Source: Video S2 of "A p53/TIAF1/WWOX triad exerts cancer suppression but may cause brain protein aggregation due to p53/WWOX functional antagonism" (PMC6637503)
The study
The authors examine the tumour suppressor protein WWOX and its partners p53 and TIAF1 in cultured cells and mice, including what they do in cell migration. Mouse embryonic fibroblasts (MEFs) were made from Wwox wild-type, heterozygous and knockout mice.

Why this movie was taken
It is the knockout half of a pair with a wild-type movie. Wwox-/- MEFs were grown for 24 h in the left and right chambers of an ibidi culture insert; the insert was then removed, leaving a cell-free gap between two cell sheets. Medium was serum-free or had 2% serum to limit proliferation (which one is not stated for this movie). Single panel, grey-scale transmitted light, no fluorescent marker, 37 °C, 5% CO2. Scale bar 200 µm. The printed clock is small; it appears to run from about 0 to 1440 min, so 97 frames are about 15 min apart. No genotype is printed in the frames; it is taken from the caption and file order.

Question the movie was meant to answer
How do cells lacking Wwox move at the edges of a gap, and what happens to the gap over time?

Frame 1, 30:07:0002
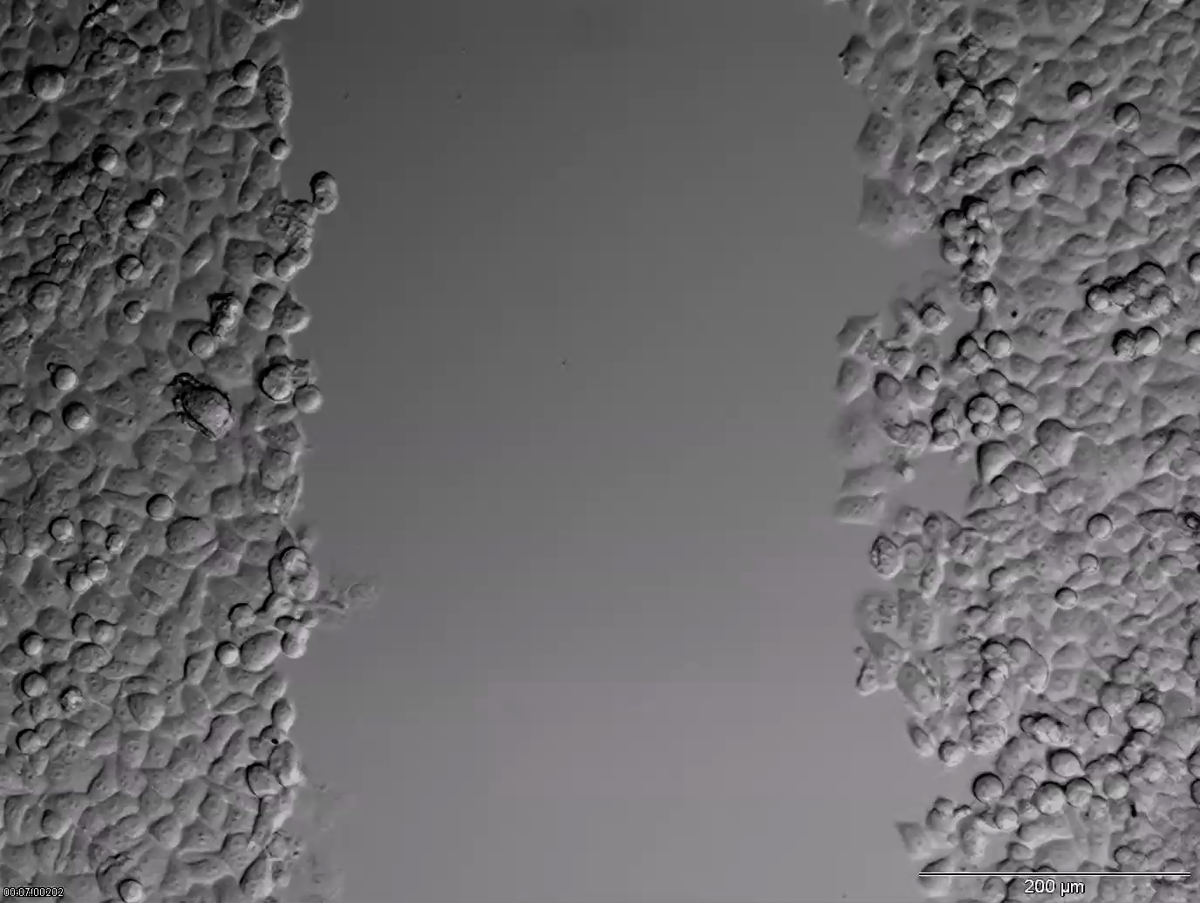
Two confluent sheets of Wwox-/- fibroblasts face a bare strip of substrate that they can now invade. Fibroblasts normally respond to a free edge by polarising: Rac-driven actin polymerisation pushes out a lamellipodium, integrins anchor it to the matrix, and myosin contraction pulls the rear along, while contact with neighbours suppresses protrusion elsewhere. Fibroblast junctions are usually weaker than epithelial ones, so front cells can advance with the sheet or break away singly. WWOX is an adaptor-like tumour suppressor that binds p53 and TIAF1, and the experiment asks how edge cells behave without it. With serum low, closure should depend mainly on migration rather than division.

The cells have barely begun to respond. The gap is still about 400 µm wide and essentially empty, and the left margin keeps the straight line left by the insert wall. The right margin is ragged, with notches and a cell-free hole behind the front, probably where cells were poorly attached or pulled off with the insert. Behind both edges the cells are packed into polygons, a compact shape for fibroblasts that suggests crowding. Many round cells sit on or among them, and could be weakly attached, dividing or dying. A few edge cells already show thin, flat margins, perhaps early lamellipodia, but one frame cannot show movement.

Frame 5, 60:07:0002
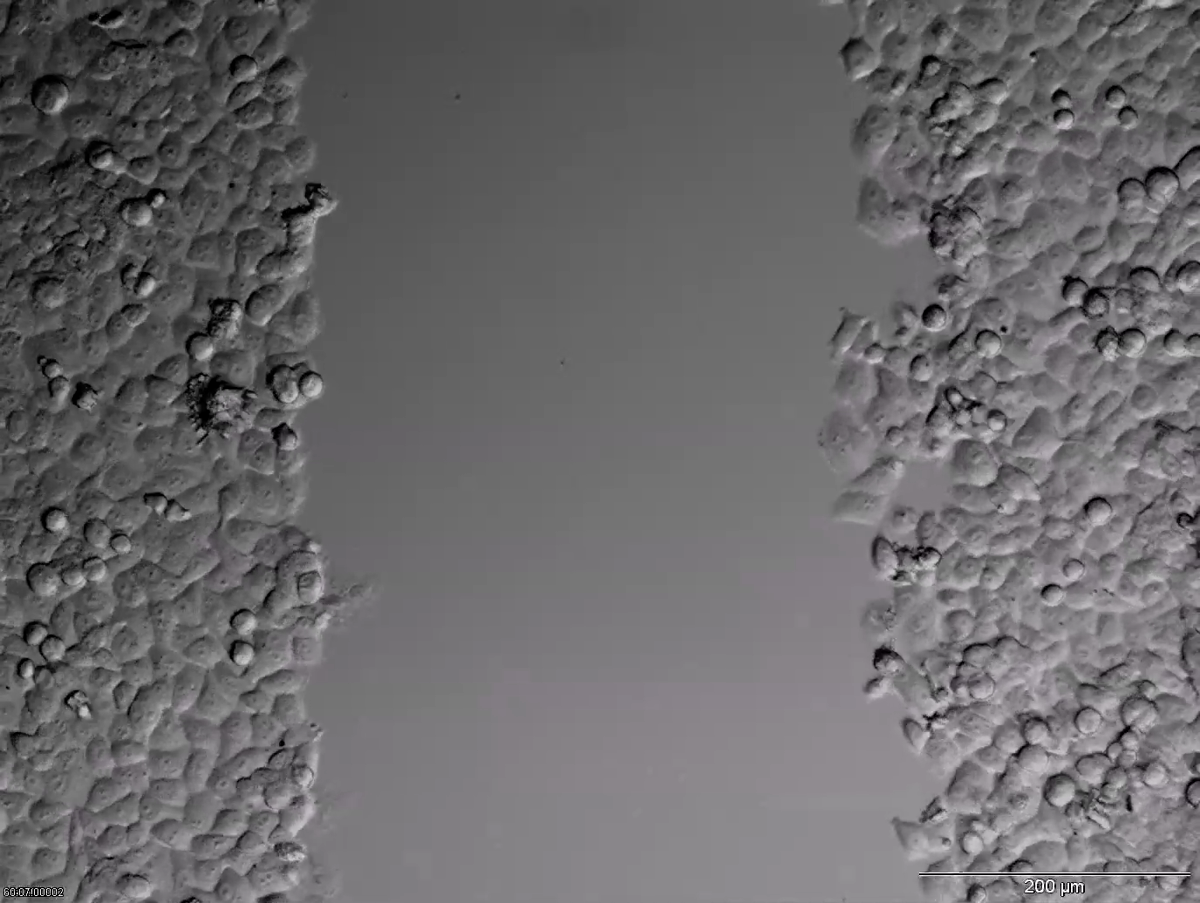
The knockout cells are mostly spreading and settling in place rather than crossing the gap. The left front has advanced by only about 5 µm on average, well under half a cell width. It moves as a continuous row whose edge cells flatten and fill small dents, so neighbours seem to stay in contact. On the ragged side, a few front cells push thin, broad margins outward, probably lamellipodia, but most of that edge gains only 2–3 µm.

Behind that edge the sheet itself slides roughly 9 µm toward the gap in this hour, faster than its own front. Probably the crowded sheet relaxes into newly free space once the insert wall is gone, although active crawling by the cells inside it would look the same. The slide, together with flattening of the cells beside the hole, narrows the hole slightly, so at least some of the rounded cells were viable and still attaching.

Others take a different course. Several cells near the ragged front shrink into dark, irregular bodies, and a large round cell breaks up into smaller spheres. This looks like apoptotic blebbing, perhaps from low serum or damage when the insert was lifted, though no death marker confirms it. Deeper in that sheet, single round cells give way to close pairs, possibly completed divisions.

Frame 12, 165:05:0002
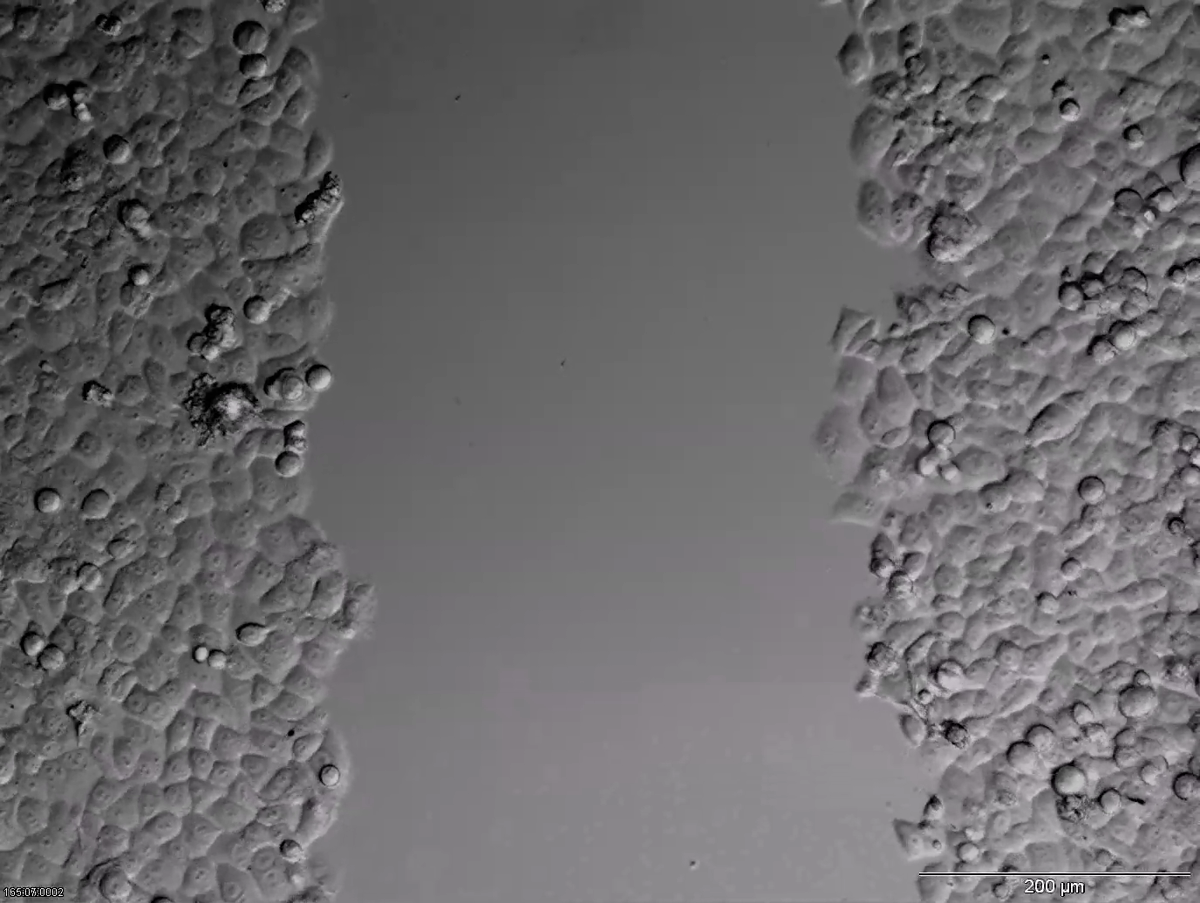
The knockout cells still favour sheet-like spreading over invasion, and the two sheets now behave differently. The left sheet advances about 10 µm on average, from 5 µm in its middle to about 15 µm in its lower half, and the row stays joined. At its foremost point the thin protrusion gains little ground while cell bodies fill in behind it, consistent with a lamellipodium that has gripped the substrate and lets the body catch up.

The ragged front gains only about 4 µm, and most of its cells keep their flat margins in place, so protrusion there is producing little net movement. Behind them, however, the hole closes almost completely as a large cell at its rear margin spreads and neighbours converge, so these cells can clearly move into free space. Probably crowding behind helps, while the front cells are well spread but weakly polarised. Round cells above the hole drift with the sheet and become fewer, through either attachment or loss. No cell has broken away into the gap, and without the wild-type movie this slowness cannot be attributed to Wwox loss.

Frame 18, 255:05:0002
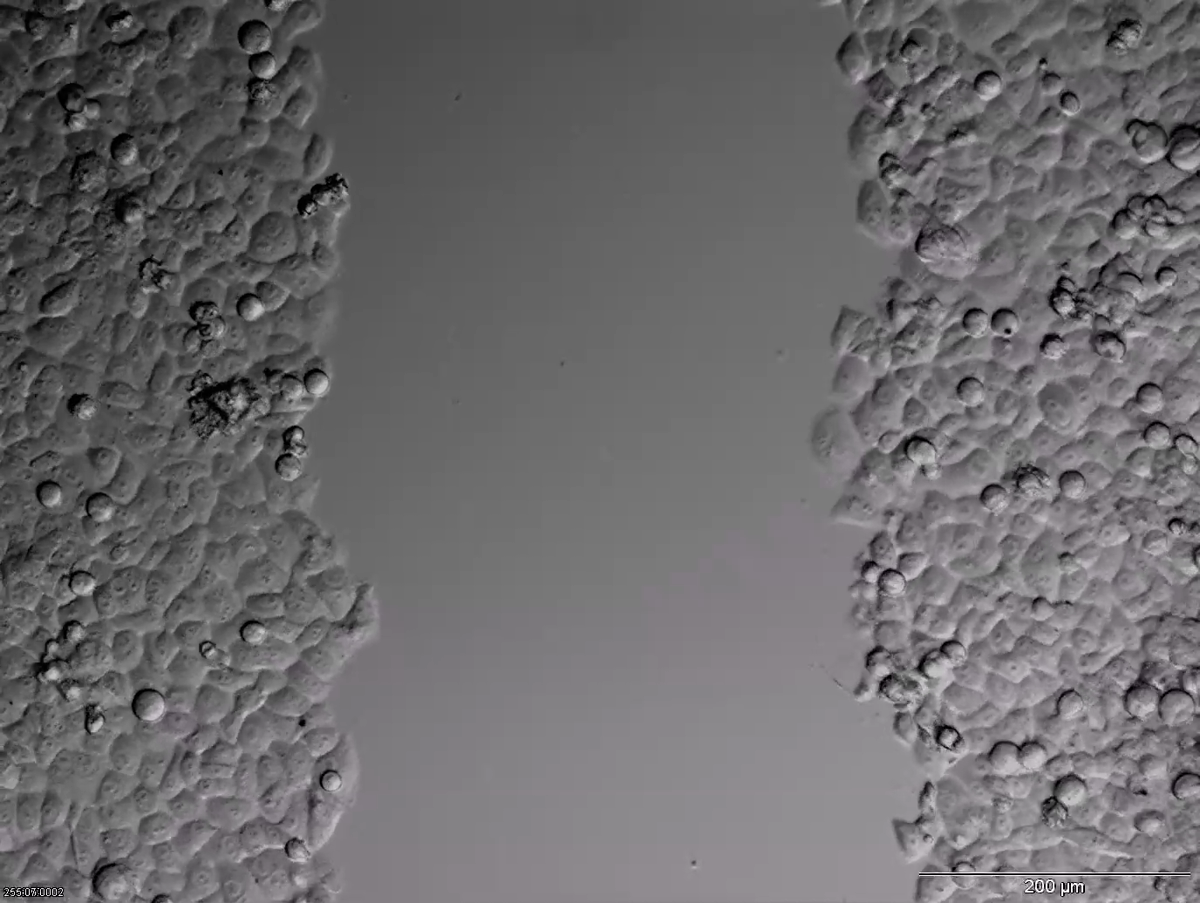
The knockout cells are turning over inside the sheets more than they are migrating into the gap. Over 90 minutes each front gains only about 3–4 µm on average. The left front, which led until now, has slowed to the pace of the ragged one, gaining at most about 6 µm in places, and its cells stay joined to their neighbours. On the ragged front, the large flat edge cells keep their outlines, and the gain comes partly from the notch and lower stretch filling in, so most attached margins still yield little traction forward.

Behind that front, new round cells appear where flat ones had been, one of them beside an existing round cell within about 15 minutes. Such quick rounding fits entry into mitosis or loss of adhesion. Nearby, at least two cells break into clusters of small blebs, consistent with apoptosis, while an elongated cell flattens into a broad polygon. Several other cells stay round throughout, longer than most mitoses last, so many are probably poorly attached or dying rather than dividing. Cell loss may relieve crowding and weaken any push from behind, but this movie alone cannot tie that to Wwox.

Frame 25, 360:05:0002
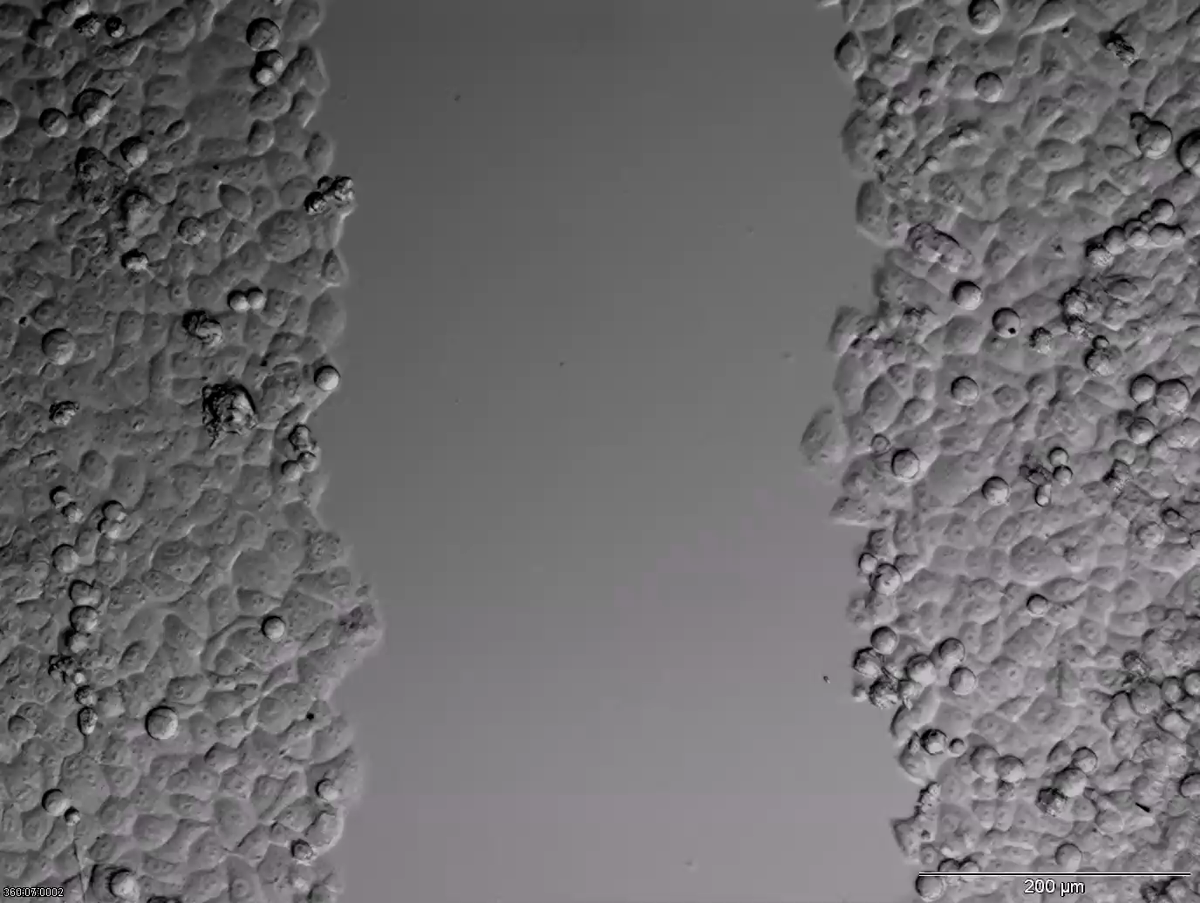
The knockout cells are still mostly holding and remodelling their sheets, with the exception of one front cell on the ragged side. This broad cell, which previously kept its outline, pushes its flat margin about 8–10 µm into the gap while its rear still touches the sheet. Its lamellipodium is therefore working, but probably cannot translocate the body quickly. The left front gains about 5 µm or less in 105 minutes, far slower than the tens of micrometres per hour common for migrating fibroblasts, and stays joined.

Lower on the ragged front, an edge cell rounds up among other round cells, so that stretch probably loses traction. Behind it, a blebbing cell breaks into separate small spheres, consistent with apoptosis continuing. In the left sheet, a string of round cells builds up away from the edge, while one round cell gives way to a close, equal-sized pair, probably a division. Rounding thus seems to include both proliferation and death, though neither is marked.

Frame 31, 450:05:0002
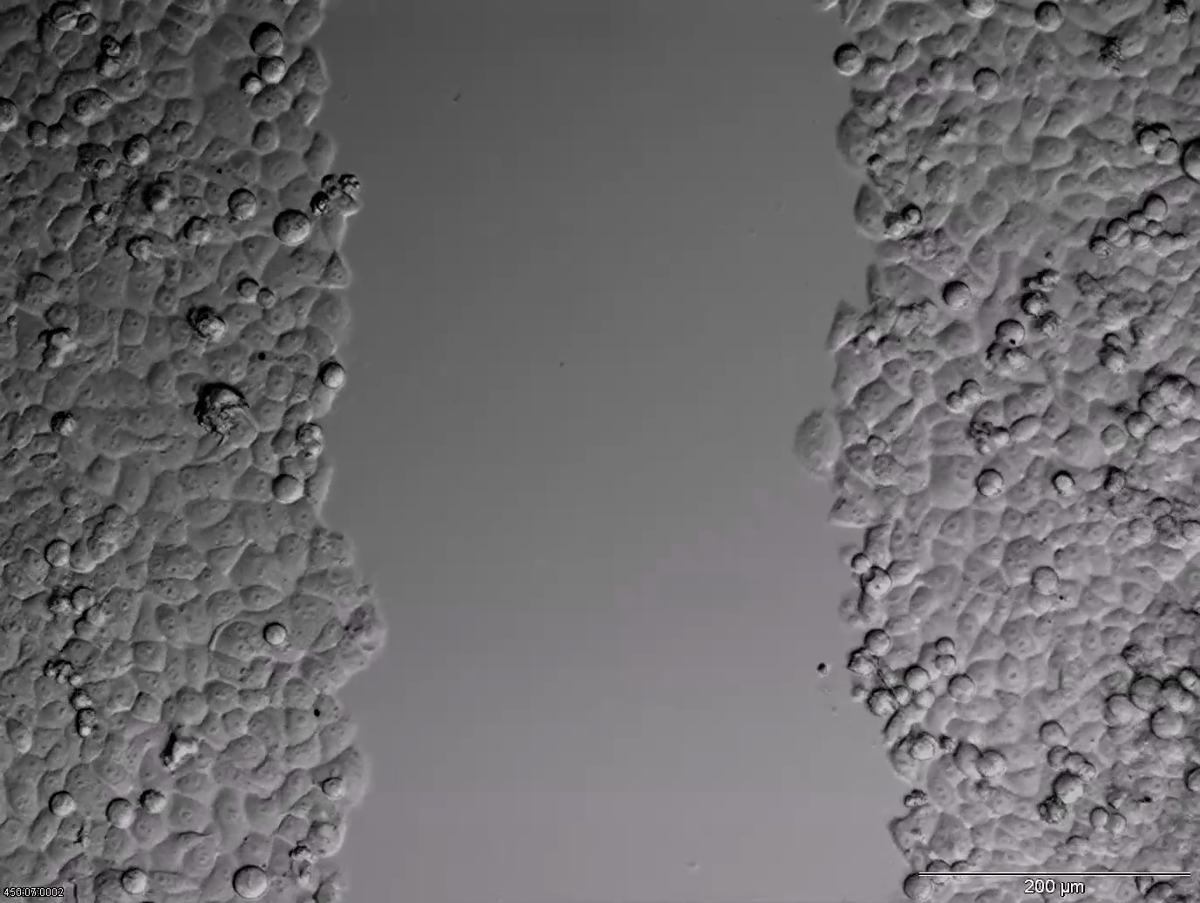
The knockout fronts keep creeping forward together, at about 3 µm per hour each, while cells inside the sheets keep rounding and dying. Over 90 minutes the left and ragged fronts both gain 4–5 µm on average, much as in the previous hours, so they are slow but not stalled. On the ragged side, the most advanced cell moves about the same distance, and its body now follows its broad lamellipodium, so contraction and rear movement probably still work, only slowly. It does not break away.

Rounded cells have different fates. A round cell just behind that leader flattens within about 30 minutes into the surrounding polygons, so it was viable, perhaps finishing mitosis. In the left sheet, a large round cell drifts roughly 20 µm, then collapses into an irregular, blebbed body within about 15 minutes, which favours loss of adhesion followed by apoptosis. Near the left edge, another cell rounds up abruptly and stays round for over an hour without dividing. Deeper in the ragged sheet, one sphere gives way to two small bodies, either daughters or fragments.

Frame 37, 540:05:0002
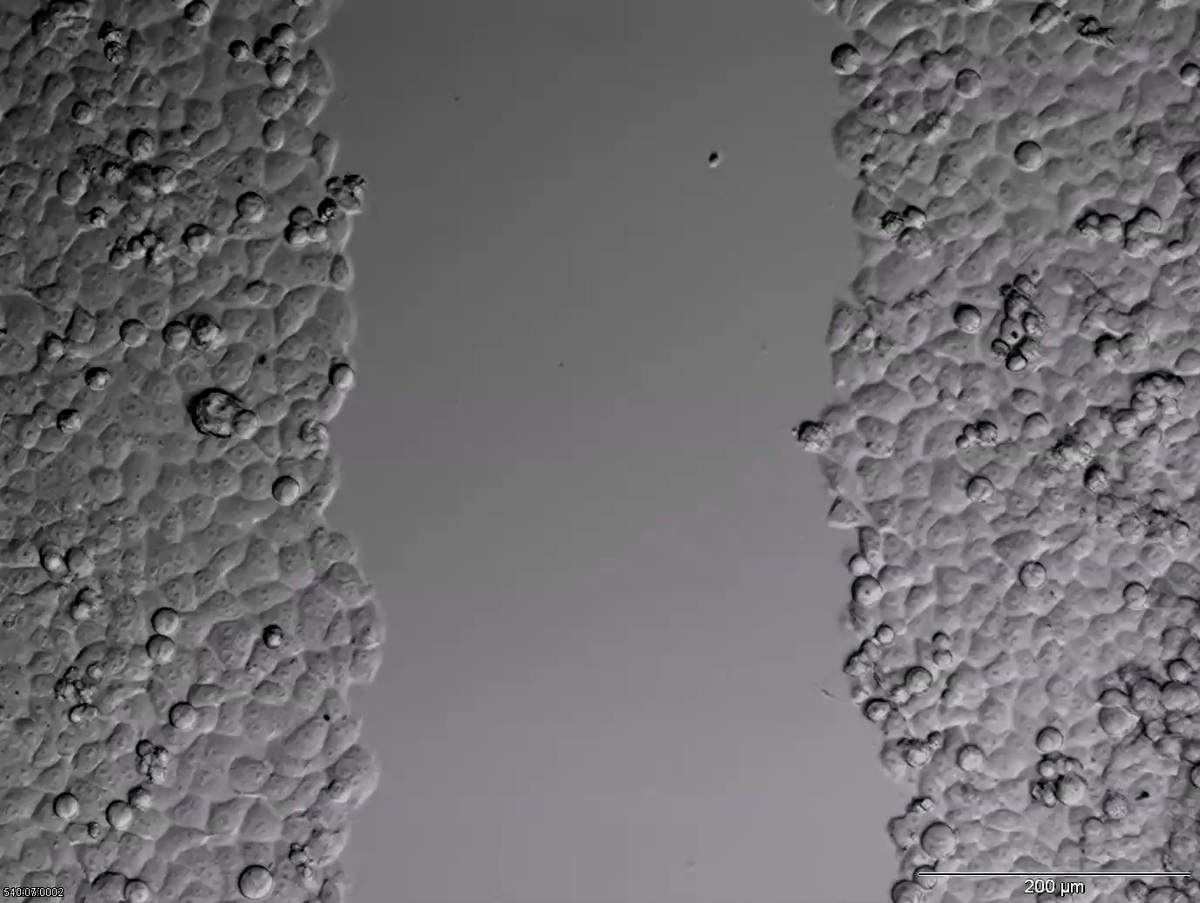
The ragged front loses its most advanced cell, probably to apoptosis, while that cell was still moving. The leader stays broad and flat for about 75 minutes and creeps another 5–8 µm into the gap. Within roughly the last 15 minutes it collapses into a small, dark, blebbed body where it stood, still touching the sheet. So fast a change suggests lost adhesion plus violent actomyosin contraction, as caspases drive in other apoptotic cells. The cell had gripped the substrate and protruded until then, so its failure looks like a survival problem rather than a lack of motility. The ragged front as a whole gains only about 2 µm in this interval.

Death is not confined to the edge: deeper in the same sheet, a large flat cell draws into a raised triangle, then breaks into granular blebs. In the left sheet, the big irregular dead body takes on a smoother, swollen outline, possibly secondary necrosis. The left front stays joined and gains about 4 µm. The small body drifting through the gap is probably loose debris, not an invading cell.

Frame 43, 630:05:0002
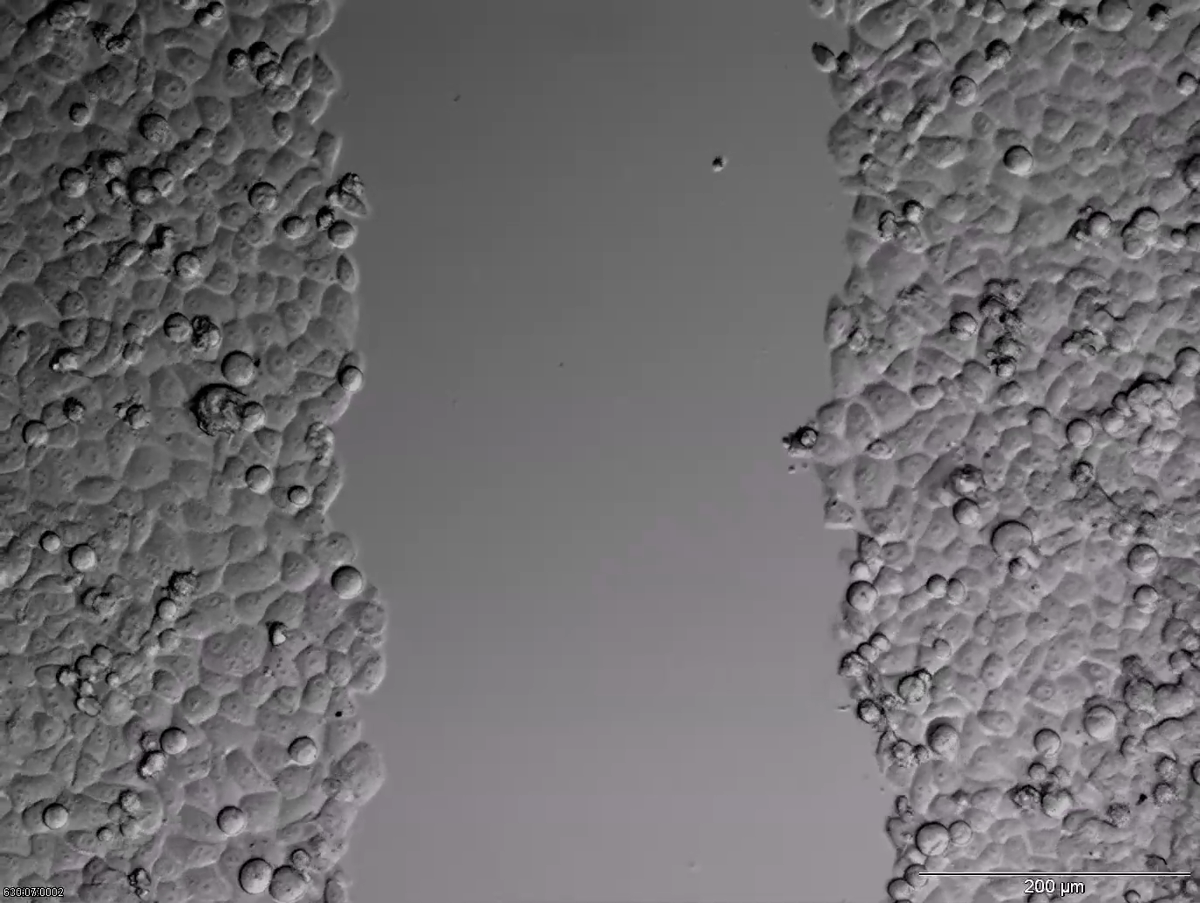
The knockout sheets still make new cells and lose others while their fronts advance slowly. Behind the ragged front, a flat polygonal cell draws up, stays round for about 30 minutes, then gives way to two equal, smooth cells that remain side by side. This is the clearest division so far, so even in low or no serum some cells complete mitosis, though the daughters have not yet respread.

Nearby, another flat cell bulges within about 15 minutes into a large smooth dome beside a small blebbed body. Failed volume control in a dying cell is probable, but without a marker apoptosis and necrosis cannot be separated.

The dead leader breaks up further and is displaced about 8 µm outward as the flat cells behind it edge forward. Its loss does not make the front retreat: the ragged front gains about 5 µm on average, slightly more than the left front's 3 µm, so neighbours take over the lead. One left-edge cell abruptly rounds up without dividing yet.

